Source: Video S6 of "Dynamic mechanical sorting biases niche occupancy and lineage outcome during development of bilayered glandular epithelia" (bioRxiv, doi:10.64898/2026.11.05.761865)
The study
The authors use live imaging of mouse embryonic gland explants and of organoids, with genetic and drug perturbations, to study how cells are organised in bilayered glands (mammary, lacrimal, salivary, prostate), which have an outer basal and an inner luminal compartment.

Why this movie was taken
It is part of the basic description of unperturbed organoids at a stage when basal and luminal lineages are already molecularly distinct. It shows a mouse mammary organoid, grown in Matrigel from sorted adult basal cells; time 0 is day 5 of culture. NLS-mKate2 (magenta) labels nuclei. Hes1-emGFP (green) reports Hes1/Notch activity and is used as a marker of luminal commitment. Three panels show the same organoid: merge (left), NLS-mKate2 alone (middle), Hes1-emGFP alone (right). Organoid time-lapses were taken on a light-sheet microscope, with a z-stack every 5 min; whether this view is one section or a projection is not stated. The printed clock runs from 00:00 to 08:00 (read as h:min). Scale bar 25 µm according to the caption.

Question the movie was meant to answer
How are the nuclei and the Hes1 signal distributed in the organoid, and what, if anything, changes in cell position or signal over time?

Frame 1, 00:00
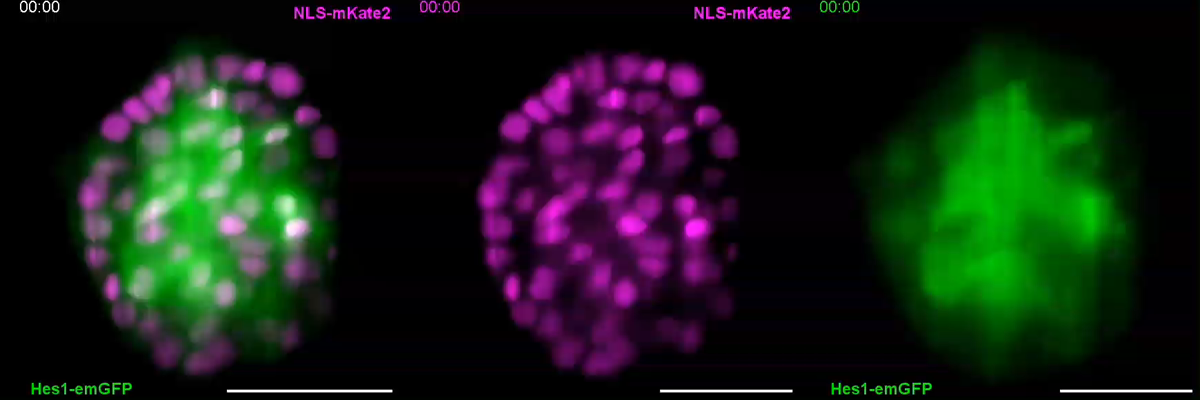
The adult basal cells that founded this organoid have rebuilt a two-compartment epithelium by day 5: an outer basal-like layer against the Matrigel and an inner mass in which cells have become luminal. In the gland, contractile basal cells contact the basement membrane and surround the luminal cells. From other work, adult basal cells are largely unipotent in place but regain multipotency once isolated, and Notch signalling, which induces Hes1, drives luminal commitment.

Here the outer cells form a nearly continuous single row of closely spaced nuclei along the organoid edge, with little Hes1 signal. The inner nuclei are more scattered, many are elongated in differing directions, and they lie within the strong Hes1-emGFP domain, so identity already matches position. The reporter is too blurred to score every cell, and its weak haze at the edge may be out-of-focus light rather than Hes1 in basal cells. No single large lumen is evident from the nuclei; small nucleus-free patches could be cytoplasm or early cavities. A few very bright inner nuclei may have condensed chromatin, from division or death, but one frame cannot tell.

The movie tests whether this arrangement is static, or whether cells move between compartments and change Hes1 level as they do.

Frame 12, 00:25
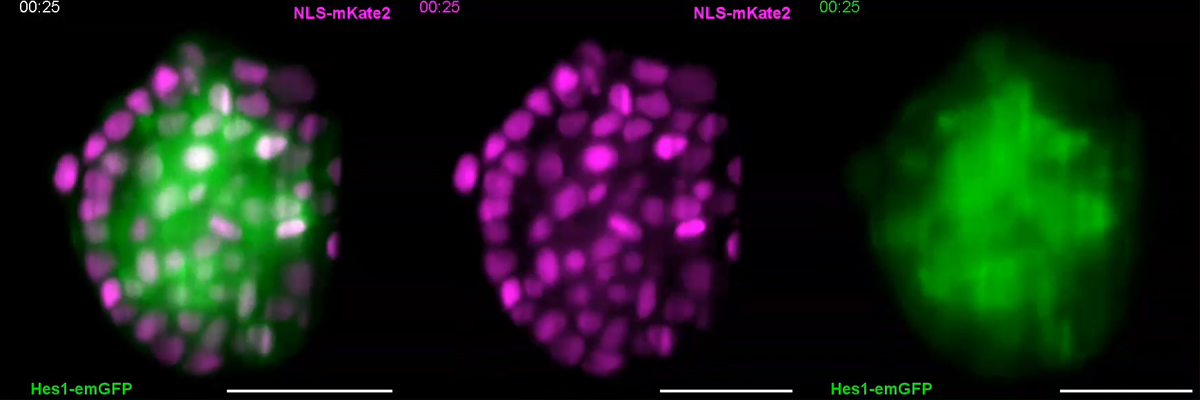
The two compartments hold while cells inside them shift, so this arrangement is maintained by moving cells. Within 25 minutes, inner nuclei change neighbours, orientation and shape: two of the brightest go from rounded to narrow and elongated, as if squeezed between neighbours or turning. Others brighten or fade, probably by moving through the viewed depth. Hes1-emGFP stays concentrated inside, and no clear crossing between compartments is visible.

In the outer row, one large nucleus keeps its sharp outline to 00:20, then becomes a broader, dim patch at 00:25. That abrupt change suggests mitotic entry: when the nuclear envelope breaks down, NLS-mKate2 spreads through the cell. Loss of focus remains possible; two daughter nuclei would settle it. By the same logic, the bright compact inner nuclei are less likely to be in mid-division than I suggested.

An outer nucleus also emerges from 00:05 beyond the row, where weak reporter haze already bulged, so that cell probably moved into view.

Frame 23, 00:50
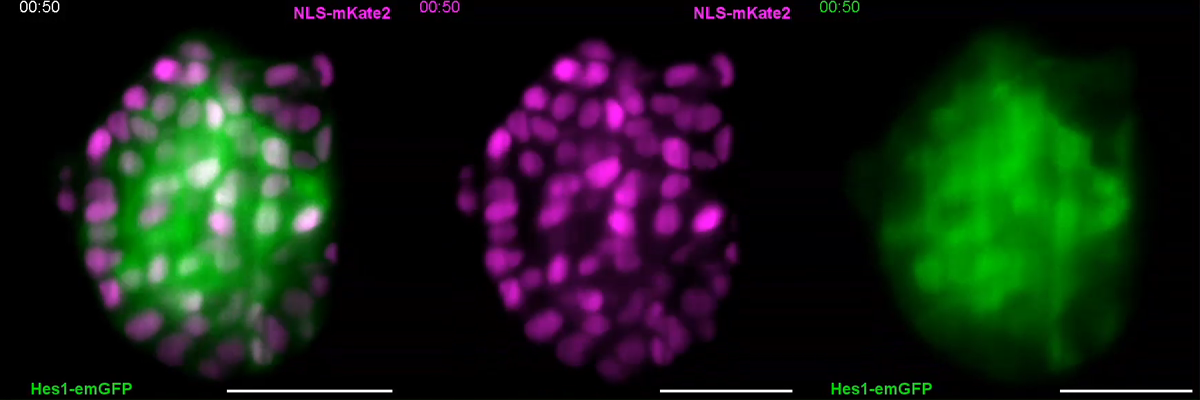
An outer cell probably divides in this interval, so the basal-like layer is adding cells while keeping its place. The dim, diffuse patch persists to 00:35. By 00:40 it has given way to a smaller dim patch at the organoid edge and dim signal further in; a narrow, curved nucleus forms in the outer patch and is clearly outlined by 00:50. That fits mitotic exit, when a re-formed envelope reimports NLS-mKate2. The second daughter probably lies inward, beside an existing elongated nucleus, but cannot yet be singled out.

Inner cells keep rearranging within minutes. One bright inner nucleus fades as another brightens nearby, so these are probably different cells passing through the view. Hes1-emGFP remains internal overall, but a Hes1-high area on the flank reaches close to the edge, around a nucleus that enlarges and brightens from 00:40. That cell may be approaching the boundary; basal contact is not shown.

The isolated outer nucleus shrinks and dims from 00:40 while a second body grows just beside it and is the larger by 00:50. One outer cell replacing another in view, or one nucleus squeezed into two lobes, fits this better than a dying cell breaking up.

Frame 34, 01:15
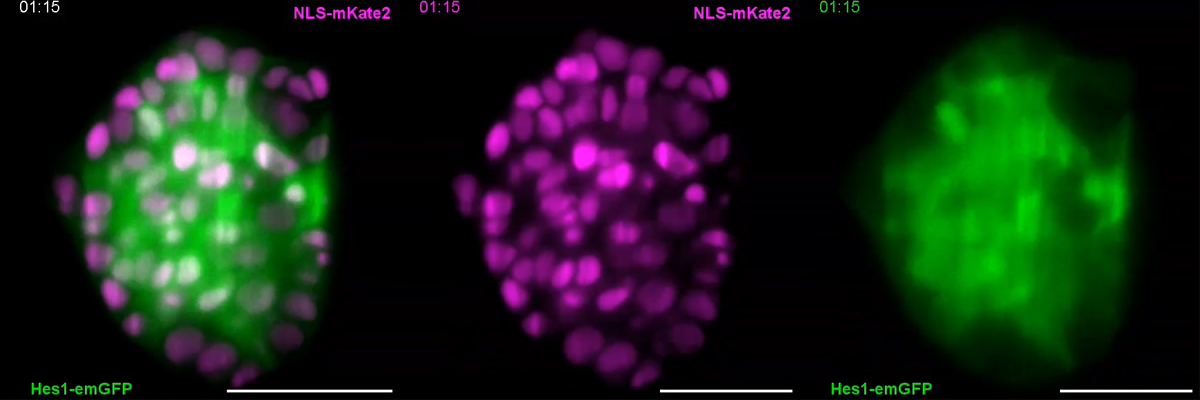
A Hes1-low cell probably moves inward across the compartment boundary on the flank, while inner cells keep exchanging neighbours. As the bright Hes1-high nucleus there fades at 00:55 to 01:00, a broad, dim nucleus with little reporter appears near the edge by 01:05. It shifts inward by about one nuclear diameter by 01:15, and strong Hes1-emGFP lies on its outer side. A change of depth could contribute. The small round nucleus within that Hes1-high area from 01:10 probably belongs to another cell.

The outer division now has two likely daughters. The curved nucleus at the edge fills out, and a second nucleus beside it separates from its elongated neighbour by 01:15. Both lie in Hes1-low territory, so this division probably adds two cells to the basal-like side. In other mammary organoids, wild-type basal cells can also leave both daughters in the outer layer [PMC12084385].

Elsewhere beneath the outer row, one Hes1-high cell becomes distinct from 00:55 and is a clear oval over a nucleus by 01:15, probably by entering view. Nuclei partly occupy a central patch that was empty at 00:50, which argues against a stable lumen there.

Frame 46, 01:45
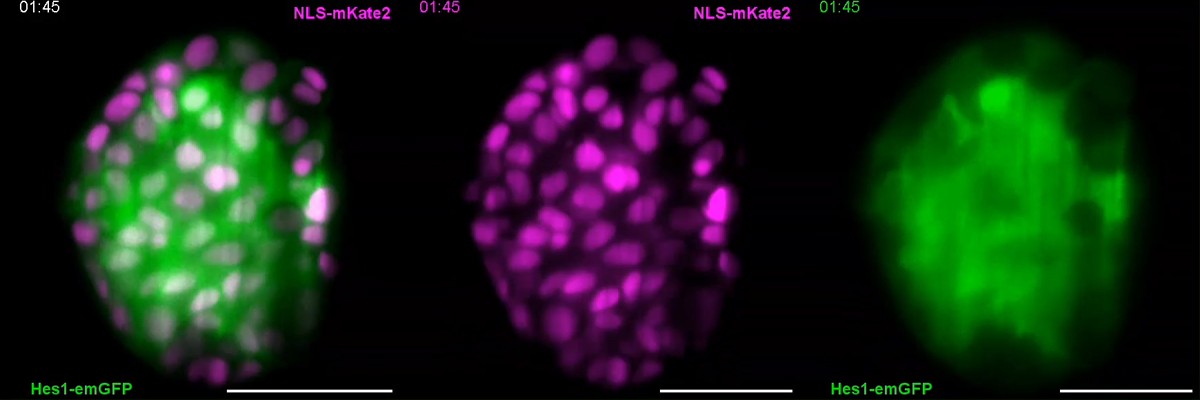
Cells on both sides of the organoid now sit where their Hes1 level would not predict. On the flank, the Hes1-low cell that moved inward stays two to three nuclear diameters from the edge from 01:25 to 01:40, as a dim nucleus in a rounded Hes1-low area. Outside it, a very bright nucleus appears at the margin at 01:20, then enlarges and elongates along the edge by 01:45 inside strong Hes1-emGFP. The usual order is therefore locally reversed, although contact with the matrix is not shown and the bright cell may have come from another depth.

On the far side, opposite the flank, a nucleus inside the Hes1-high domain moves toward the edge between 01:20 and 01:45, while outer nuclei next to its path thin into slivers. A luminal-type cell is probably pushing outward between basal-like neighbours.

Beneath the outer row, the Hes1-high oval narrows to a thin strip reaching outward between neighbours, as if squeezed or extending a process. A second Hes1-high cell beside it becomes large and round by 01:35, probably mainly by entering view. Most outer cells remain Hes1-low.

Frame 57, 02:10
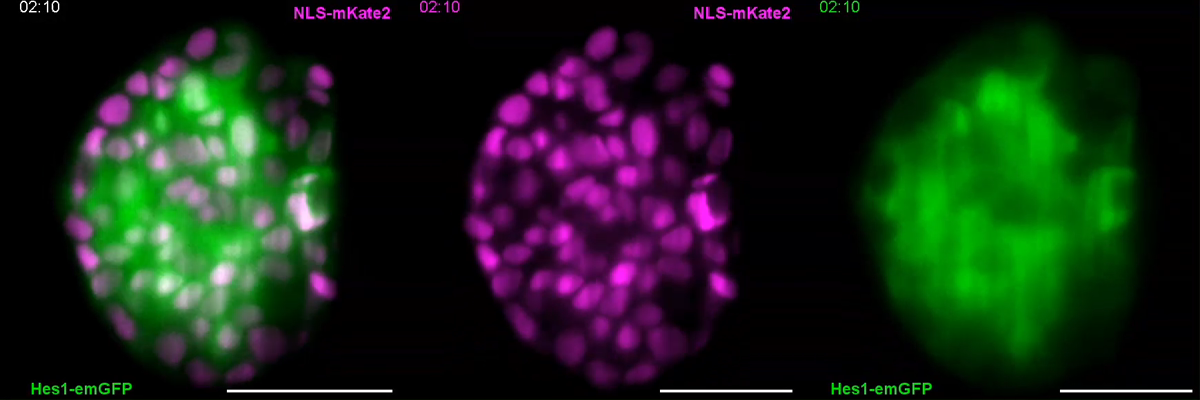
Cells continue to trade places near the edge on both sides. Opposite the flank, the outward-moving cell lies about one nuclear diameter from the edge by 02:05, between Hes1-low outer nuclei. Local Hes1-emGFP is weaker there than it was deeper inside, but light from neighbours mixes in, so a fall in Notch activity is not shown.

On the flank, the very bright nucleus becomes broad and blocky by 01:50 to 02:00, shifts slightly inward, then bends into a crescent by 02:10. Hes1-emGFP takes the same cupped shape around a rounded, reporter-poor area at the margin, which could be a Hes1-low neighbour, a vacuole or a rounded dividing cell. The Hes1-low area just inward closes by about 01:55, and a faint Hes1-low nucleus emerges at the margin beside the bright cell by 02:05 to 02:10. It may be the inward cell coming back, as the authors mark in their close-up of this organoid, but it is not visible throughout.

Inner cells keep reshuffling: the bright central nuclei fade and nuclei lie in weaker Hes1-emGFP by 02:10, so the core may be uneven in Hes1. Beneath the outer row, the thin Hes1-high strip is largely lost.

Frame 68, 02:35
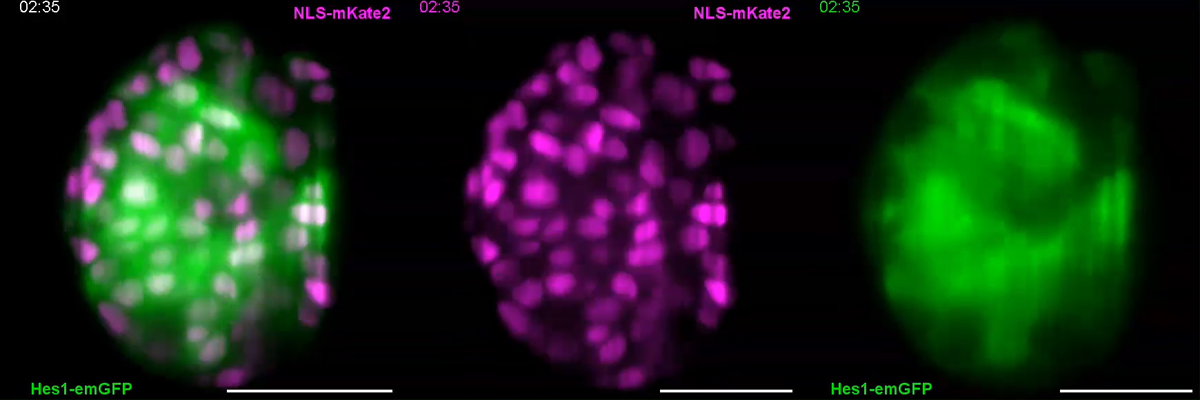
Hes1-high cells now reach the margin on both sides of the organoid. On the flank, the crescent nucleus rounds up by 02:15 and the reporter-poor pocket closes by 02:20, which weakens the idea that a Hes1-low neighbour was displacing it. By 02:30 two bright nuclei lie side by side within Hes1-emGFP strips that reach the edge. They may be daughters, but I see no clear mitotic stage, so a second cell entering view is equally possible. The Hes1-low nucleus that emerged at the margin beside them stays there.

On the far side, the cell that moved outward stays near the edge. From 02:25 a Hes1-emGFP strip beside it reaches the organoid margin between two Hes1-low outer nuclei, so Hes1-high cytoplasm probably fills a gap in the basal-like row. Matrix contact is not shown.

Inside, the broad dim patch resolves by 02:20 into one compact nucleus beside an existing neighbour, which fits overlap or turning better than division. Central nuclei thin out around 02:20, then others move in by 02:35, again arguing against a fixed lumen. Hes1-emGFP stays weaker there, with a brighter arc around it.

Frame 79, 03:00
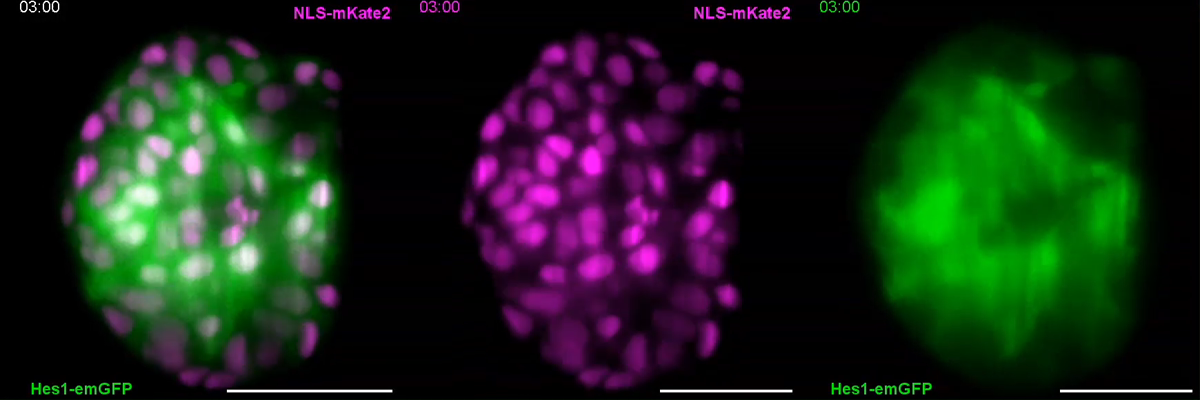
One inner cell is either being strongly deformed or beginning to die. Its nucleus is large and round at 02:40 to 02:45, becomes lobed by 02:50 and is a cluster of small bright bodies by 03:00. NLS-mKate2 stays concentrated in the pieces, which argues against mitosis, when it should spread through the cell. Persistent fragments would support death. This cell sits in the central Hes1-weak zone, now more sharply bounded by Hes1-high cells. Nuclei still occupy that zone, so it is probably a group of Hes1-low inner cells rather than an open lumen. A smaller irregular nucleus nearby thins and disappears by 03:00, through death or leaving view.

On the flank, the paired nuclei separate: one lies at the margin and one just inward by 03:00, both within Hes1-emGFP. They are therefore moving independently, whatever their origin. On the far side, the Hes1-high strip still reaches the margin, with the nucleus of the outward-moving cell just inside, so a gap in the basal-like row can last at least half an hour. Near the outer row, a Hes1-high wedge with no obvious nucleus appears from 02:50, probably a cell process. Most outer cells remain Hes1-low.

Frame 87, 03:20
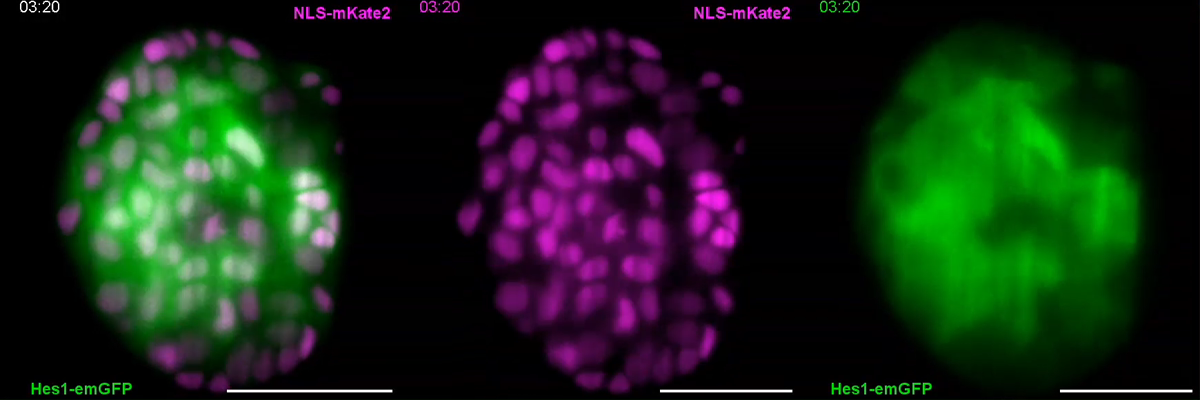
The deformed inner nucleus does not stay in pieces: it becomes a bent nucleus with a small side body by 03:05, a single elongated one at 03:15 and an irregular, dimmer one at 03:20. Squeezing between neighbours is so far likelier than fragmentation, although pieces may have left view. Nuclei still lie in and around the Hes1-weak zone, which argues against an open lumen.

At a Hes1-low pole, a nucleus with little reporter appears just inside the outer row at 03:05 to 03:10 and moves about one nuclear diameter further in by 03:20, to the border of the Hes1-high domain. This is probably a Hes1-low cell leaving the basal-like side.

On the flank, Hes1-high cells gather into a tight group: the bright nuclei go from two or three at 03:00 to about five by 03:20, within a broadened Hes1-emGFP patch. With no mitotic stages seen, cells probably arrived from neighbouring positions or depths. This side is unusually flat, so I cannot be sure that it is the basal margin. Along the bright arc, a large elongated nucleus comes into view in strong Hes1-emGFP from 03:05. Most outer cells remain Hes1-low.

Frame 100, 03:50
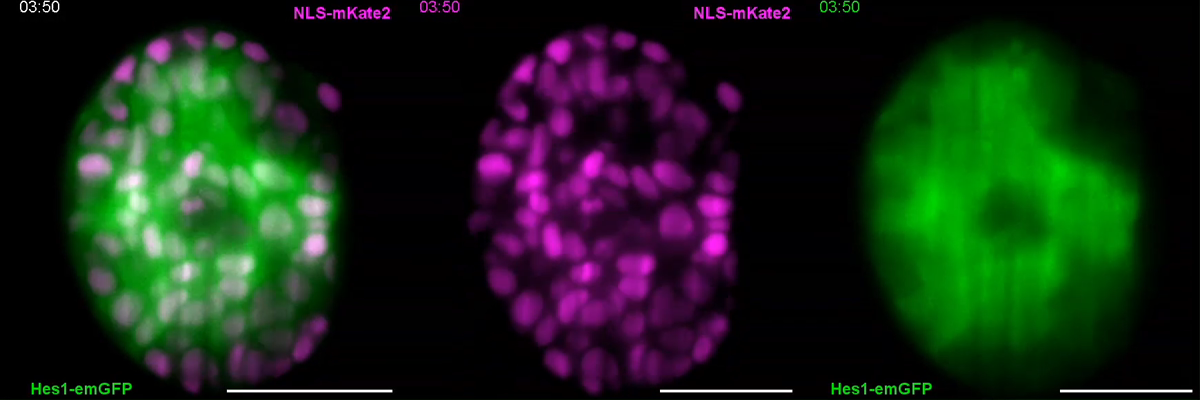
The inner cells now seem to organise around a small central space, which makes an early lumen possible. By 03:40 the Hes1-weak zone is rounder and more sharply bounded, and several bright nuclei stand side by side along one border. Three nuclei in it shrink or fade in turn: one by 03:30, another by 03:45, and the deformed one, leaving an irregular remnant by 03:50. They may have died or been cleared, moved aside or left view. The zone is low in both signals by 03:50, whereas a nearby nucleus-poor area keeps strong Hes1-emGFP, as expected of cell bodies. Residual signal means Hes1-low cells could still fill the zone.

On the far side, a second Hes1-high cell approaches the edge, going from about two nuclear diameters away at 03:20 to one by 03:50, so outward movement of a luminal-type cell is not a single event.

On the flank, the cluster thins from about five bright nuclei to three or four, while a large round nucleus appears just inward by 03:50. Hes1-emGFP now runs from this flank to the central ring, so these cells probably belong to the inner population. Most outer cells remain Hes1-low.

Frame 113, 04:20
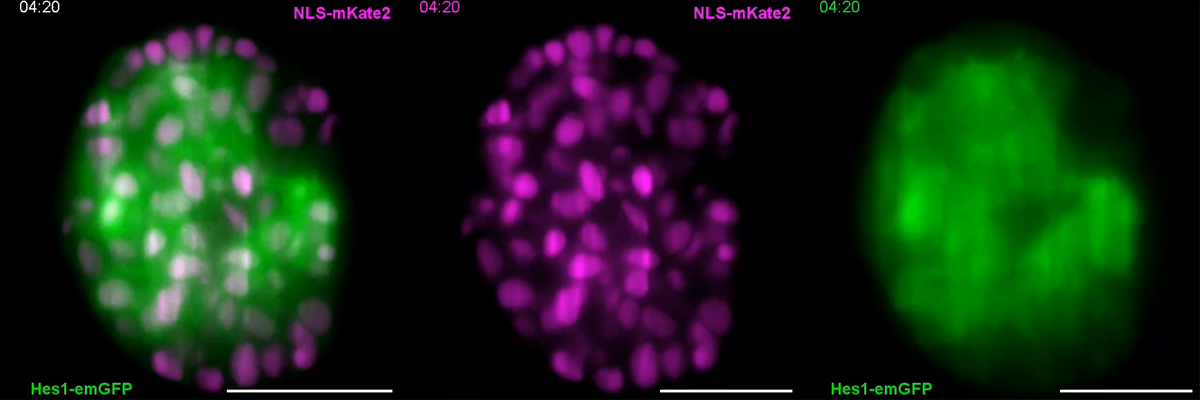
A Hes1-high cell just inward of the flank probably divides, so growth is not confined to the outer row. Its large round nucleus loses more than half its NLS-mKate2 signal between 03:50 and 04:00 as it becomes a broad patch, as when the reporter spreads after envelope breakdown. A thin, curved nucleus forms along one border of that patch by 04:05 to 04:10, and an oval one sharpens in the rest by 04:20. Two nuclei rebuilt in the space of one cell fit daughters, although no chromosome figure is resolved.

The central Hes1-weak zone changes from round to a wedge pointing toward the flank. The small remnant there is gone by about 04:05, while a nucleus with little reporter emerges on its border by 04:00 and becomes a spindle across the zone by 04:10. That favours a squeezed Hes1-low cell over an early lumen, though a collapsing cavity remains possible.

On the far side, a Hes1-low nucleus settles along the margin by 04:15, outside the first cell that had moved outward, so basal-like cover there is restored. The second Hes1-high cell stays close to the edge nearby. A Hes1-high patch also brightens on this side, with a small nucleus outside it.

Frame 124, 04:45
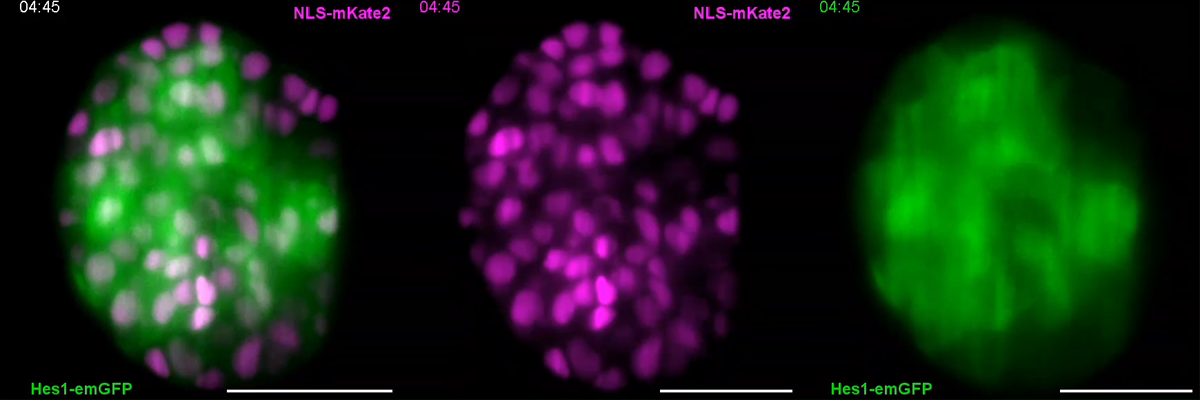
The inner cells rebuild the central area again, and the Hes1-weak wedge does not last. From 04:30 it becomes rounder, and by 04:45 a curved Hes1-emGFP band lies across it, leaving smaller, less distinct weak patches. The spindle-shaped nucleus shortens by 04:25, and an oval then an elongated nucleus occupies this area, probably the same cell turning or a neighbour replacing it. The two bright nuclei bordering the zone fade, one by 04:30 and the other by 04:40. Such quick remodelling fits cells squeezing past one another better than a stable lumen.

Inward of the flank, the oval and the narrow nucleus that formed after the suspected mitosis remain side by side to 04:40 to 04:45, joined by a third, fainter neighbour at 04:30. Their persistence as a pair in strong Hes1-emGFP strengthens the case that a luminal-type cell divided.

On the far side, a thin Hes1-emGFP rim reaches the organoid margin outside the second outward-moving cell by 04:40 to 04:45, so it probably touches or nearly touches the edge. Three nuclei below the central zone become very bright in a line from 04:40; straight-edged brightness suggests uneven illumination rather than condensed chromatin. On the Hes1-low shoulder, outer nuclei align more continuously along the edge.

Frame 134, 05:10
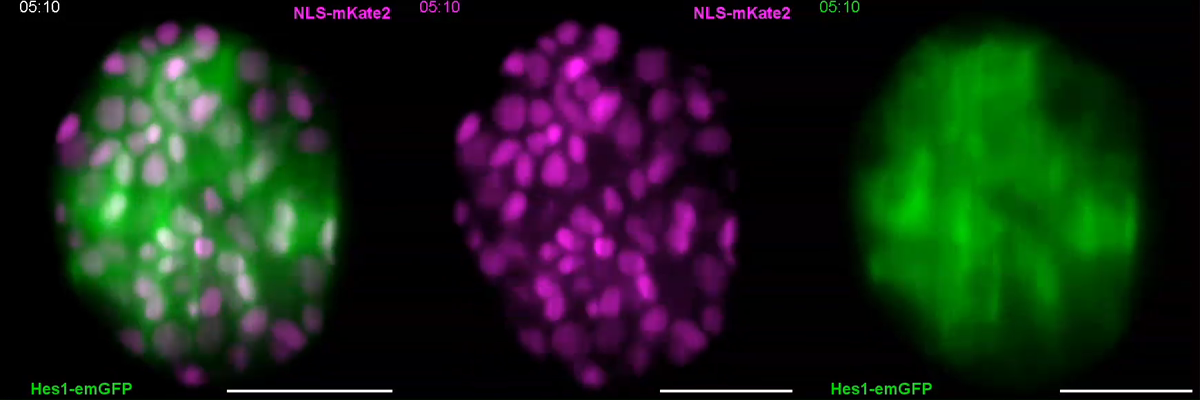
The inner cells keep repacking, and the central Hes1-weak area narrows from a rounded zone to an oblique slit by 05:00 to 05:10. A faint, curved nucleus there becomes a clear crescent by 05:00, then a straighter oval by 05:10, as if a cell had bent around a neighbour and been released, though turning or entering focus could contribute. This favours motile cells over a stable lumen.

On the far side, the second outward-moving Hes1-high cell stays about one nuclear diameter from the edge, and a bright Hes1-emGFP rim lies at the organoid margin outside it to about 05:10. A luminal-type cell can therefore remain at or near the basal position for half an hour without visibly losing its reporter; contact with the matrix itself is not shown.

Below the central zone, the middle nucleus of the bright line thins at 04:55 and is lost by 05:00, while the upper one stays bright but becomes smaller; compaction is possible, but death is not shown. On the shoulder, narrow, crowded outer nuclei at 04:50 give way to broader, more spaced ones. On the far side, a broad, dim nuclear patch beside the outer row from 05:05 could be a cell entering mitosis or coming into view. The flank remains Hes1-high.

